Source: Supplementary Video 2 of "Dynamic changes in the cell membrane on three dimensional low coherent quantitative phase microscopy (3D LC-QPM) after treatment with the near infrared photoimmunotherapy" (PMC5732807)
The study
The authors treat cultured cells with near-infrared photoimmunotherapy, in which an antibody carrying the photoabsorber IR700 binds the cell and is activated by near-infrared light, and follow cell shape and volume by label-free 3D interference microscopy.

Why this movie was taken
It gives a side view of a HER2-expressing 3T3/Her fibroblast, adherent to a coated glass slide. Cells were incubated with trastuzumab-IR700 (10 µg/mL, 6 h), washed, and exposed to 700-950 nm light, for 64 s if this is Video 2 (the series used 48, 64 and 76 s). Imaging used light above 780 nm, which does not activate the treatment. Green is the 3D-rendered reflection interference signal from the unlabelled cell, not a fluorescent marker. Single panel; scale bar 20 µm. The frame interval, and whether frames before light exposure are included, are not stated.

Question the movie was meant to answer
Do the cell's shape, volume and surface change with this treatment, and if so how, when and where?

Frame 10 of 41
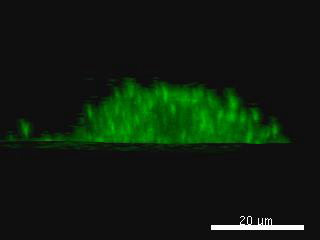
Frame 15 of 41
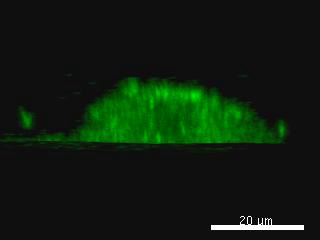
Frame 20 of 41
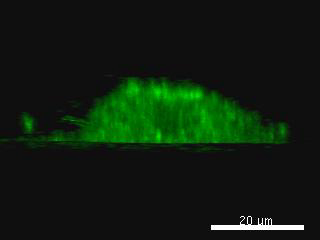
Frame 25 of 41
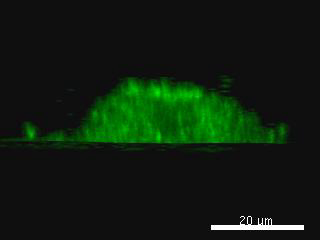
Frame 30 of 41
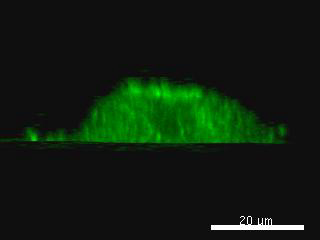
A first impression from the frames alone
A strong reflecting layer consolidates under the roof as the cell swells, and then never leaves. Frames show: before the gap, strong grains are scattered through the depth. Over frames 10-17 separate spots under the roof join into a nearly continuous band about 1-2 µm below the upper surface, capping the weak centre, and it stays to frame 41. The notes mention reflectors under the roof but do not explain how the band forms. Inference: the top of a swollen nucleus, organelles trapped between nucleus and membrane, a collapsed actin cortex, or aggregated antibody-receptor material could each make such a layer. The weak zone directly below favours a nuclear cap or compressed organelles.

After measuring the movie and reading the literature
Layer above cell centre brightens in one cell
In one of three filmed cells, a weak reflecting layer about two micrometres under the cell's top, already present before the killing light, became a brighter, continuous sheet mostly after the cell had finished swelling; the other two cells did not show this, and what the layer is was not tested.

The limits come first. A lasting brightening of a layer under the roof is seen in 1 of 3 filmed cells. No label identifies the layer, no unlit cell is supplied, and its cause is untested.

In this HER2-bearing fibroblast, killed by antibody-targeted light, I measured reflectance against depth below the roof. A central band is real, continuous from frame 17, and lasts to the end. It is not saturated, moves with the roof rather than staying at one optical depth, and has no lasting counterpart at the cell's sides.

Its described origin is wrong in two ways. The pre-light frames already hold a layer at the same depth, about 2.4-2.6 µm, at 1.27 times the core; afterwards the ratio reaches 1.78. And most of the gain follows swelling: by frame 12 height had made 86% of its change, the layer 26%. Contrast rises first because the core dims, as dilution would give, then because the layer brightens. Matching Fig. 1B panels to frames suggests about 25 s per frame (inference), placing the gain near or after rupture.

The other cells count against a general effect. The 48-s cell has a cap over a weaker zone before light; its contrast rises briefly because the core dims, then returns to baseline. The 76-s cell has no lasting layer. The paper's legend says all three ruptured, so rupture alone does not predict the layer. Texture freezes in all three cells too, without brightening in the other two, so loss of motion explains the layer's permanence but not its gain.

The best account for this one cell is a layer on or near the nuclear roof, reflecting more once cytosol is lost, at about 40%. Other microscopes see the upper nuclear envelope without labels and report low index contrast, and the same group saw cytoplasmic protein fall at rupture. Against it, the brightening extends past the weak centre at both ends, which suits compacted membranes or organelles about as well. Aggregated receptor is unlikely but untested after light.

The paper prints the band unlabelled in Fig. 1B and does not discuss it; Supplementary Figures 1 and 2 concern antibody distribution. The nearest opened paper, from the same group, covers swelling and rupture but no such layer in the passages read; ethanol necrosis gives a loss of reflectivity instead. What remains new is a small, single-cell observation. A nuclear-envelope label in the same imaging, with unlit and hypotonic controls, would test it.

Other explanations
1. Membranes or organelles compacted under the roof, not specifically on the nuclear surface. FOR: spots join, layer extends past the weak centre. AGAINST: depth constant, no measured approach to the roof. Untested by label. 25%.
2. Optical: less motion blurring of fringes and frozen speckle. FOR: texture freezes as the band brightens. AGAINST: texture also freezes in Videos 1 and 3 (to 0.93 and 0.92) with no band gain (97 to 101; 146 to 146), and core and side intensity do not rise with the band. Freezing alone is insufficient but explains the permanence. 15%.
3. Dilution of the core only, no real change in the layer. FOR: core falls on swelling in all three cells; Video 1 is explained mainly by this. AGAINST: main-movie band rises from 114 to about 149 while the core is flat at 82-85. 8% as the whole account.
4. Collapsed actin cortex or actin cap. FOR: location. AGAINST: no label; 2 µm is deep for cortex. 5%.
5. Aggregated antibody-receptor. AGAINST: APC described as uniform on the membrane before light; distribution after light untested. 2%.
6. Rendering, roof-edge or fixed-depth effect. AGAINST: no lasting band at the sides or in Video 3; band moves with the roof. 5%.

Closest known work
Nearest: PMC5354669 (opened, passages): same group, microscope and therapy; swelling by water entry, rupture, cytoplasmic GFP loss. In the passages read, no layer over the nucleus.
PMC5732807 (opened, source): same cell, layer printed but not described.
PMC6692322 (opened, passages): reflection interferometry of the nuclear envelope about 4 µm above the cell bottom, very low index contrast; live stem cells, no killing.
PMC10081331 (opened, passages): confocal iSCAT of apical and basal nuclear envelope, HeLa; no killing.
PMC12384366 (opened, passages): full-field OCT of ethanol necrosis, HeLa; leakage and LOSS of reflectivity, opposite to the local gain here.
PMC11174527 (opened, passages): holographic tomography of autophagy, apoptosis and ferroptosis; transmission, no photoimmunotherapy, no dorsal layer in passages read.
Left as new: only the late brightening of a pre-existing sub-roof layer after photoimmunotherapy, in one cell.

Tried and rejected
Fixed optical depth: rejected. Generic roof-edge effect: rejected, no lasting band at the sides. Saturation or repeated frames in ordinary cell frames: not found. New layer formed after light: rejected. Formation during swelling: rejected for most of the gain. Permanence special to the band: rejected. Texture freezing as sufficient cause: tested in all three movies and rejected. Rupture as sufficient cause: not supported by Videos 1 and 3. My earlier claim that the brightening lies only over the weak centre: withdrawn. The first Video 3 run failed and was redone; Video 1's truncated window was replaced by a fixed one. Not possible here: labels, unlit control, refocusing, hypotonic swelling.

